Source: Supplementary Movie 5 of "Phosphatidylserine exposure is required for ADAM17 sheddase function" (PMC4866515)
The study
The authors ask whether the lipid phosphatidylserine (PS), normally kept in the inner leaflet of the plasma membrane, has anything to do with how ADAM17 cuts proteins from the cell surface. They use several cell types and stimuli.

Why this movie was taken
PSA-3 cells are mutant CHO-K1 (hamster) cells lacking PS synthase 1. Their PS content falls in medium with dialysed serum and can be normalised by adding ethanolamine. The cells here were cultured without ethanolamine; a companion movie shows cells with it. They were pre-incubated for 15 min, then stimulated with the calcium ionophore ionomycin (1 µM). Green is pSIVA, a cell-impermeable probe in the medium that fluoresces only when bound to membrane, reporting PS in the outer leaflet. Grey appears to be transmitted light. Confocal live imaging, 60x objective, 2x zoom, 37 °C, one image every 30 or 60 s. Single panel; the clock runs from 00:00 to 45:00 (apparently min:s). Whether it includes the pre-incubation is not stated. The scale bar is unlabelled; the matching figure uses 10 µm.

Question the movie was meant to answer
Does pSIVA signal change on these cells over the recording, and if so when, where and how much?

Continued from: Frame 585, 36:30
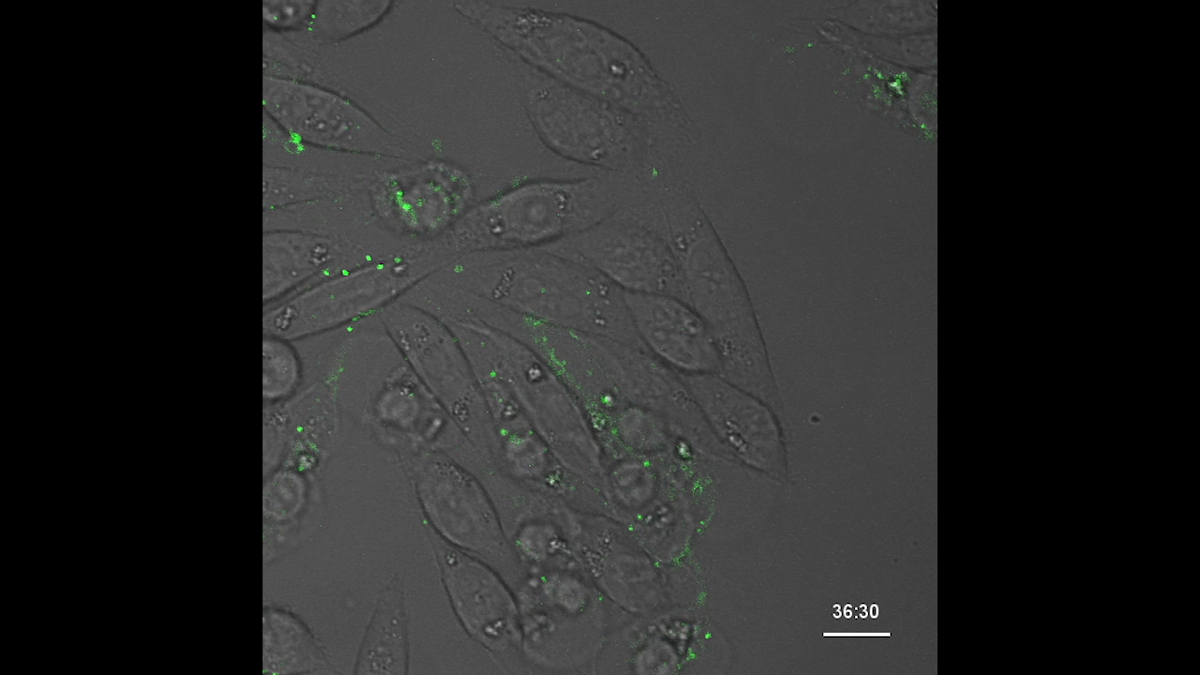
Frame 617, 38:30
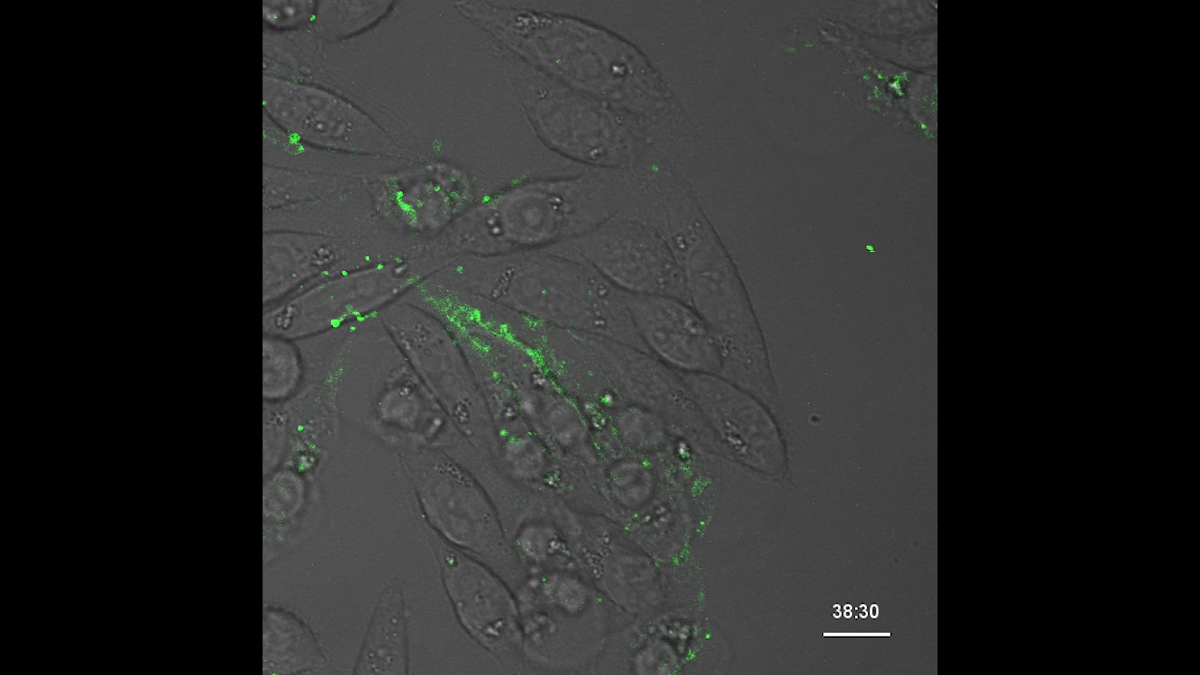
A central-bundle PSA-3 cell abruptly collapses and exposes PS along its tail, 20 minutes after the first response. It is still smooth and spindle-shaped at 37:00; by 37:30 its crisp outline is gone, its nucleus stands out in a granular body, and pSIVA speckles its tapered end. The signal then brightens over the next minute, condensing into a line with hollow knobs that reaches along the margin toward the nucleus.

The change is too fast for ordinary motility and suggests failure of the cortex or membrane, perhaps after a late calcium surge. Rupture could admit pSIVA to inner-leaflet PS, but the nuclear region stays largely unlabelled, so scrambling confined to the tail also fits. The knobs are probably vesiculating membrane.

The elongated cell's lower streak lengthens by 37:00, gains a bright bead by 37:30, then holds while its shape stays intact, so local PS exposure does not require collapse. Many other cells remain dark.

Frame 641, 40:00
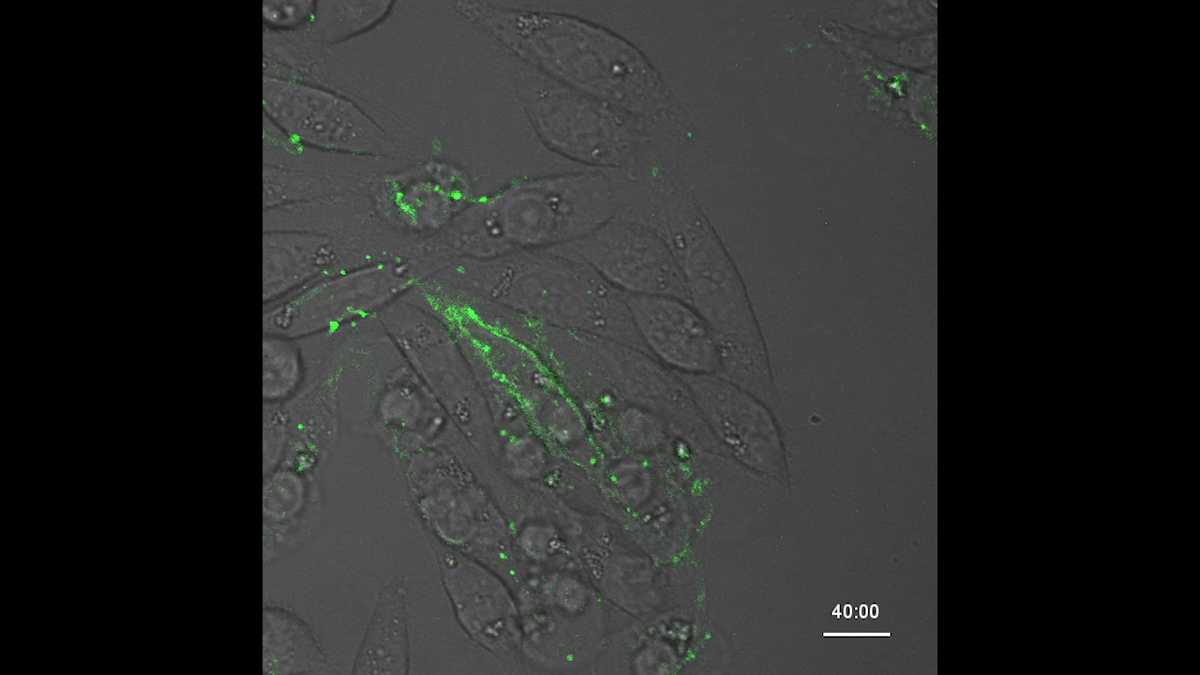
The collapsed central-bundle PSA-3 cell now exposes PS around most of its perimeter. From 38:30 to 40:00 pSIVA runs from the tail along both margins and past the nucleus, and its patches merge into near-continuous lines, so exposure is no longer confined to the tail as suggested at 38:30. The interior stays mostly dark, with only faint stippling over the nucleus. This favours scrambling that spreads through the plasma membrane, though probe entering through a small tear could also reach inner-leaflet PS.

A second cell, lower in the group, changes shape in a similar way: smooth at 39:00, it turns granular with a scalloped, blurred outline by 39:30, and by 40:00 only faint pSIVA speckles its margins and the area around its nucleus. Contraction or structural failure could explain this, and its label stays far weaker than the bundle cell's. Here the shape change precedes detectable PS by about 30 s, whereas in the bundle cell the two appeared together.

A beaded PS-bearing strand also appears by 39:00 between the collapsed spindle cell and its lower neighbour, perhaps a retraction fibre or a vesiculating membrane tether. Many cells remain dark, so late exposure still proceeds cell by cell.

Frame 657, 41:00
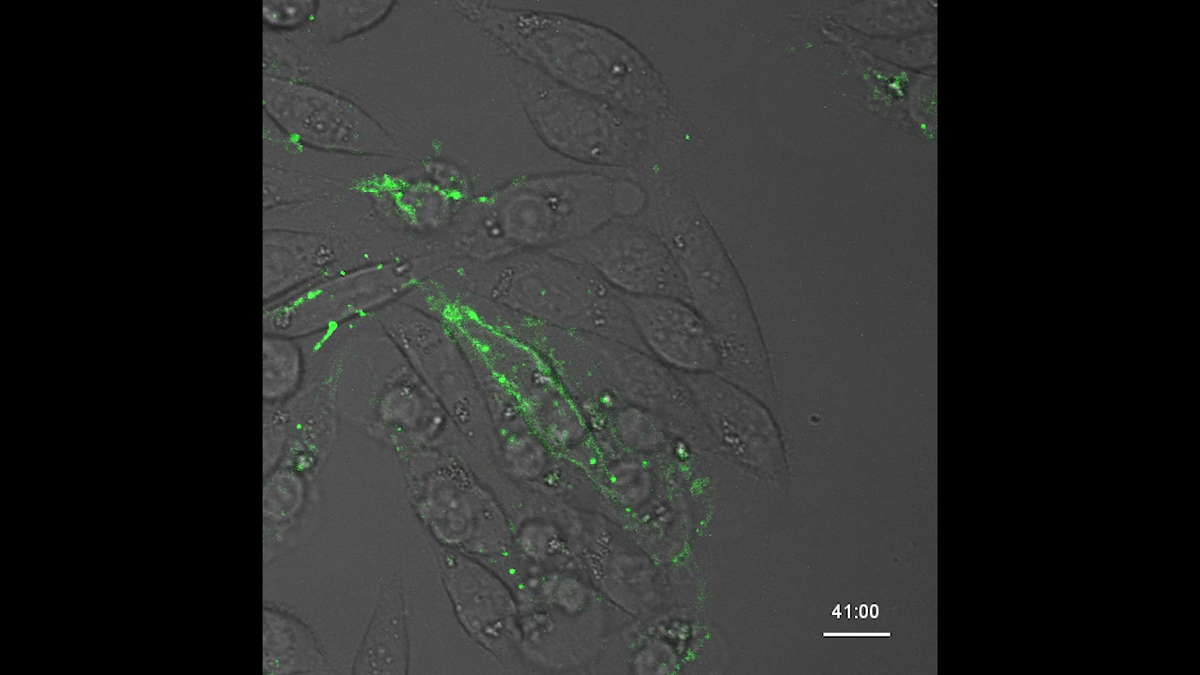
PSA-3 cells continue to expose PS, but now mostly as local extensions of membrane that was already labelled. The elongated cell grows a pSIVA-bright tail from the bead on its lower margin: a stub at 40:00, it lengthens steadily away from the cell through 41:00, about 4 µm if the bar is 10 µm. This is probably a membrane tubule pushed or drawn out, though scrambled lipid spreading along an existing thin fibre would look similar. A faint line inside its upper margin also brightens, yet the cell keeps its shape.

On the collapsed spindle cell, labelled membrane spreads outward on the side away from the beaded strand, faint at 40:30 and dense by 41:00; spreading exposure or unfolding debris could explain this. Its lower neighbour, smooth-ended at 40:30, inflates a rounded bleb at its far end by 41:00 without detectable pSIVA, again separating blebbing from exposure.

The collapsed central-bundle cell's rim holds nearly steady as its tail signal condenses, so its fast phase seems over.

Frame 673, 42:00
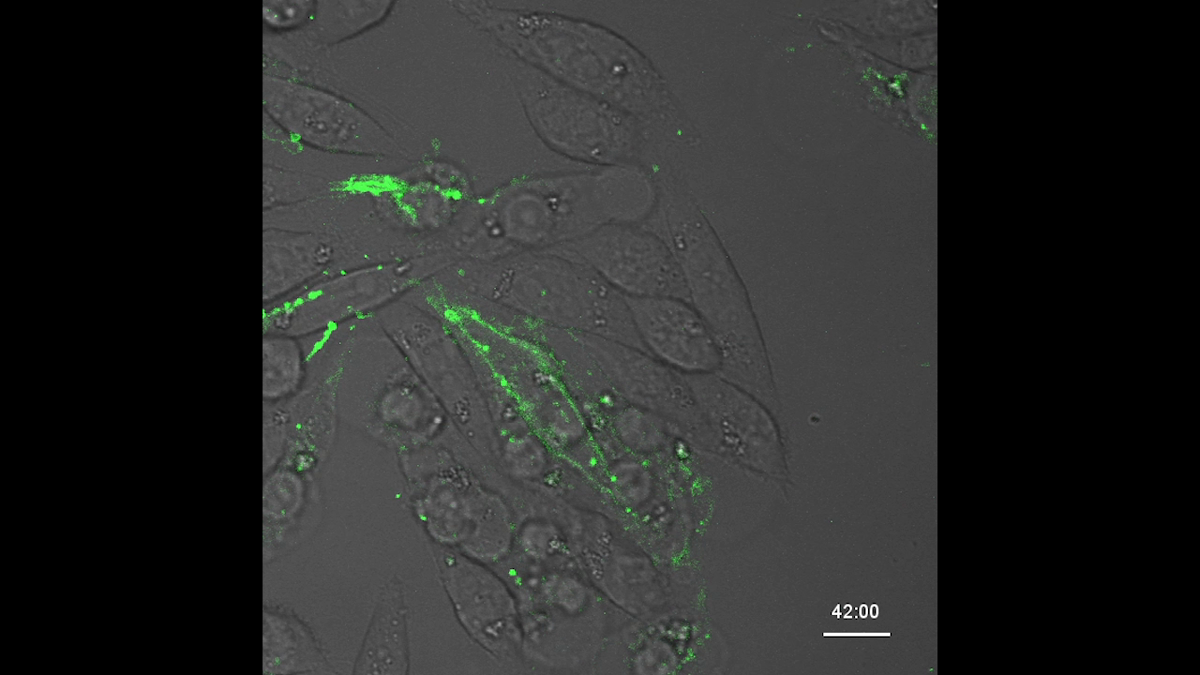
PS-bearing membrane keeps growing from existing sites while other cells swell without showing a PS rim. On the collapsed spindle cell, the loose pSIVA patch becomes dense by 41:30 and by 42:00 extends farther outward as closely packed, roughly parallel streaks. Aligned streaks fit exposure spreading along retraction fibres or folded membrane better than unfolding debris, though probe reaching inner-leaflet PS through torn membrane would also label them.

The elongated cell's tail gains about 2 µm in this minute and now carries a swelling midway, hinting at pearling of a thin tubule. Its inner line brightens and breaks into beads, while the body holds its shape.

The spindle cell's lower neighbour widens its bleb until it forms a broad, smooth end. The low cell that turned granular at 39:30 now smooths its outline and inflates a rounded bulge beside its nucleus. A surface that still holds pressure favours reversible contraction in that cell over rupture. Neither expanding surface gains a pSIVA rim, so cortical weakening and PS exposure still run separately. The central-bundle cell's rim fades slightly, mostly along its upper margin, consistent with its active phase being over.

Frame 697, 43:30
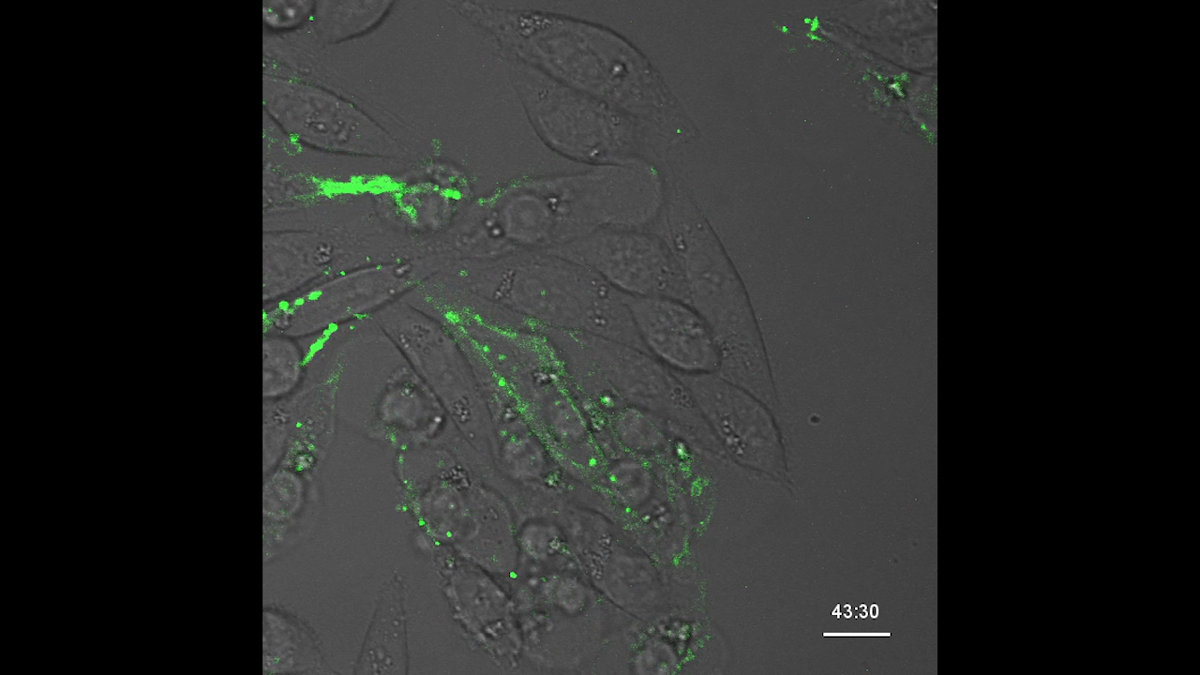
PSA-3 cells are still being recruited to late responses, nearly half an hour after the first PS exposure. A cell low in the group, smooth and spindle-shaped through 43:00, has scalloped, granular margins by 43:30 without a pSIVA rim. This resembles the contraction seen around 17:00 and probably reflects a late calcium rise in that cell, though early structural failure is possible. Its upper neighbour, the cell that contracted at 39:30 and then bulged, gathers pSIVA puncta along its free margin about four minutes after its shape change, more like small PS-bearing buds or captured vesicles than whole-surface exposure. A process tip beside the isolated cell gains a bright cluster by 42:30, followed by further spots: another local onset.

The collapsed spindle cell's streaks lengthen by about 4 µm if the bar is 10 µm, while the elongated cell's tail thickens and lengthens more slowly, by only about 1 µm. The central-bundle cell's lines loosen into dimmer stippling, consistent with lateral dispersal, vesiculation or PS recovery. Many cells remain dark, so onset, growth and fading coexist.

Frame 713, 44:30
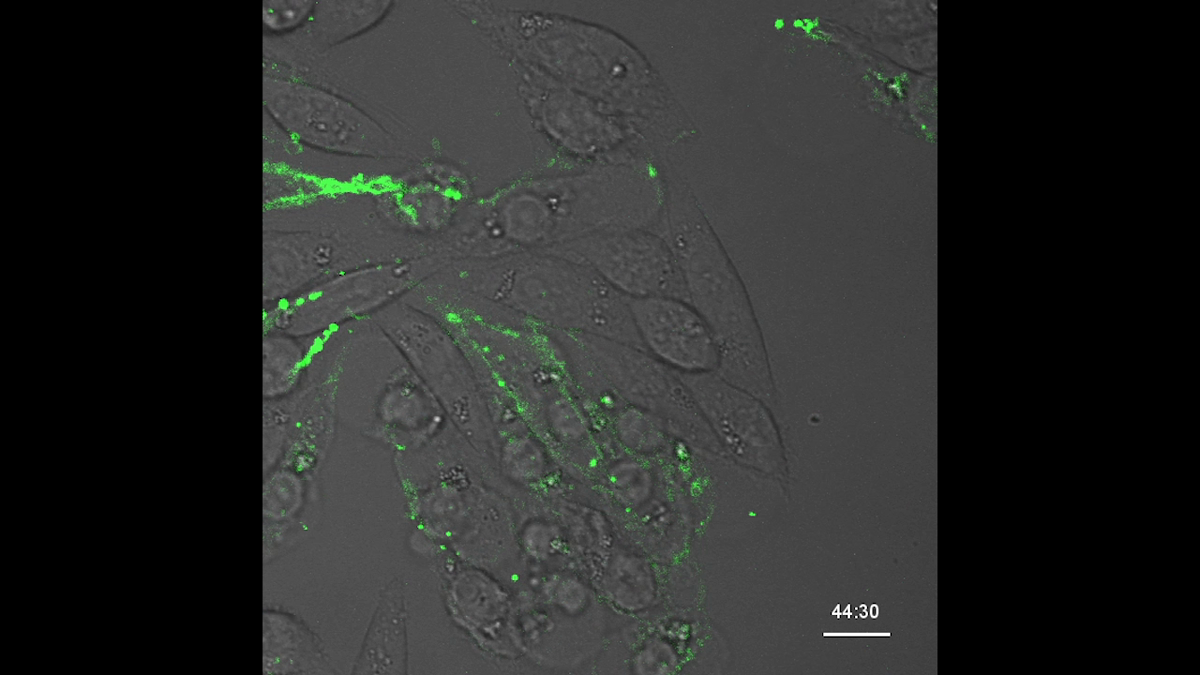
PSA-3 cells keep entering the response, contracting before they show PS. A second low cell draws in around its nucleus by 44:00, and the lower of the two cells at the top of the group, smooth at 44:00, is scalloped and granular by 44:30. Neither has a clear pSIVA rim, which fits separate late calcium surges tightening the cortex. The low cell that contracted at 43:30 rounds further, still largely dark.

On the collapsed spindle cell, the streaks fork by 44:00 into two lines running several micrometres outward. They seem to follow opposite edges of a cell or process, so exposure spreading along plasma membrane now fits better than the retraction fibres I favoured at 42:00. The elongated cell's tail speeds up again, adding about 2.5 µm in this minute.

The lower neighbour's broad bleb has a small, steady pSIVA spot at its far edge, present since before the bleb reached it. At 44:30 that spot brightens about tenfold and a faint line joins it as the bleb's outline blurs. PS may be reaching the bleb late, but the earlier spot makes an adjoining cell or process an equally likely owner.

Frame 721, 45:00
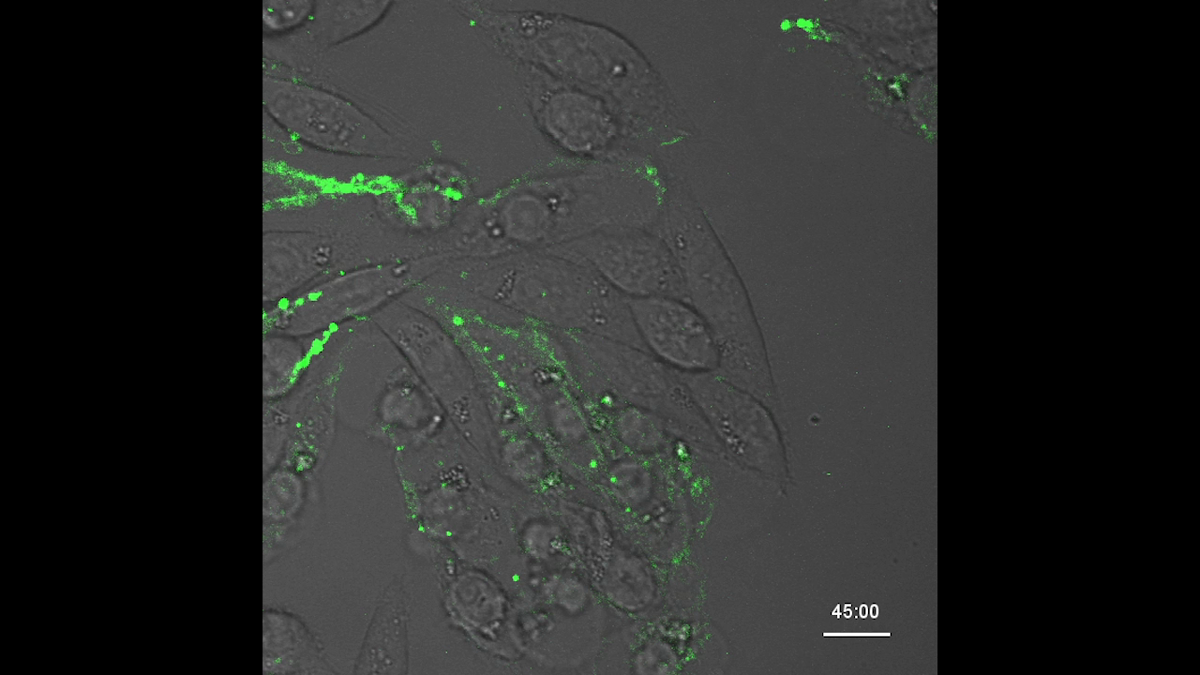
The PSA-3 cells end the recording with the late response unfinished, though little changes in these last 30 s. The lower cell at the top of the group continues the contraction begun at 44:30: its granular body tightens into a compact oval around the nucleus, still without a clear pSIVA rim, so contraction again comes first. A short streak beside the pair's tapered end brightens, possibly local exposure on a thin process. The spot at the broad bleb's far edge gains signal and spreads into a dotted line, which fits PS along a membrane border better than a stuck particle, although its owner remains unclear. The collapsed spindle cell's lines and the elongated cell's tail hold nearly steady.

Across the movie, cells kept PS hidden until 16:30, then exposed it briefly, and later more extensively but in uneven, local patches; many never gained a rim. PS-depleted cells can therefore still label. The companion PSA-3 cells with ethanolamine start about a minute earlier and label more of their surface throughout, roughly fourfold more per cell area at 18:30 and threefold at 45:00. This fits depletion limiting exposure, although it is one field of each and some late signal here may reflect rupture.

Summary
Mammalian cells generally keep PS in the inner leaflet with ATP-driven flippases; high calcium can inhibit these and activate scramblases. These PS-depleted PSA-3 cells showed only pSIVA specks through 16:00, while moving normally. From 16:30, probably within two minutes of ionomycin if the clock includes the pre-incubation, several cells contracted and exposed PS along margins and processes. Others followed by 18:30. Most rims faded to puncta by 21:00, perhaps through flippase recovery, endocytosis or shedding, while one strand brightened and smooth blebs grew with little pSIVA. From 22:30, PS appeared mainly on local strips, strands and hollow bodies, some of them pearling. A low cell ballooned by 28:00; the spindle cell rounded by 30:30 and collapsed by 32:30, with pSIVA puncta accumulating from about 33:00. A central-bundle cell collapsed and labelled together at 37:30, was marked around most of its perimeter by 40:00, then dimmed. Meanwhile the elongated cell grew a labelled tail, and bright lines extended from the collapsed spindle cell. New cells were still contracting at 44:30.

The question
PSIVA signal clearly changes. It is nearly absent from 00:00 to 16:00, appears at 16:30, and outlines a few cells by 18:30. Excluding the bright strand by the oval cell, labelled area then falls by about a third by 22:00. Later signal is patchy, and most of it comes late: labelled area rises almost fourfold between 36:30 and 45:00, on margins, thin processes, puncta and collapsed cells. Many cells never gain a continuous rim.

In the companion with ethanolamine, labelling starts at 15:00–15:30 and spreads over most cells. Its labelled share of cell-covered area is about 4.5% against 1.1% here at 18:30, 11% against 0.8% at 30:30, and 11% against 4% at 45:00. This fits depletion delaying and weakening exposure. But each condition is one field, the companion is more crowded, matched display settings are assumed, and some late signal here may be inner-leaflet PS reached through ruptured membrane. Ionomycin addition is not marked; that labelling in both PSA-3 movies and the ionomycin-stimulated HaCaT movie starts only after about 15:00 supports a clock that includes the pre-incubation. ADAM17 activity is not shown.

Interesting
1. Contraction often precedes detectable PS, by about 30–60 s in some cells, and some contracted cells stay dark (17:00–18:30, 39:00–45:00). The order is not universal: the central-bundle cell collapsed and labelled within the same 30 s. One low cell contracted at 39:30, then smoothed and bulged, so granularity need not mean rupture. Calcium may tighten the cortex at a lower threshold than scrambling. I am fairly confident of the order where it is seen, less of the cause. Calcium imaging with pSIVA, with and without myosin inhibition, would test it.

2. Large smooth blebs expand with little or no pSIVA (19:30–30:30, 41:00–44:00). Scrambling may be excluded there, or scarce PS may be diluted. The uncoupling is clear, but the explanation is open. An inner-leaflet PS sensor, a general membrane dye and ethanolamine rescue could separate these.

3. The elongated cell keeps its shape while faint border beads brighten and a PS-bearing tail forms, growing to about 11 µm (34:30–45:00). Scrambling could be confined to a domain, or lipid could be spreading along a tubule or a neighbour's fibre. My confidence is moderate. Sparse membrane labelling, photobleaching recovery and scramblase (for example TMEM16F) knockout would help, with an impermeant DNA dye to exclude rupture.

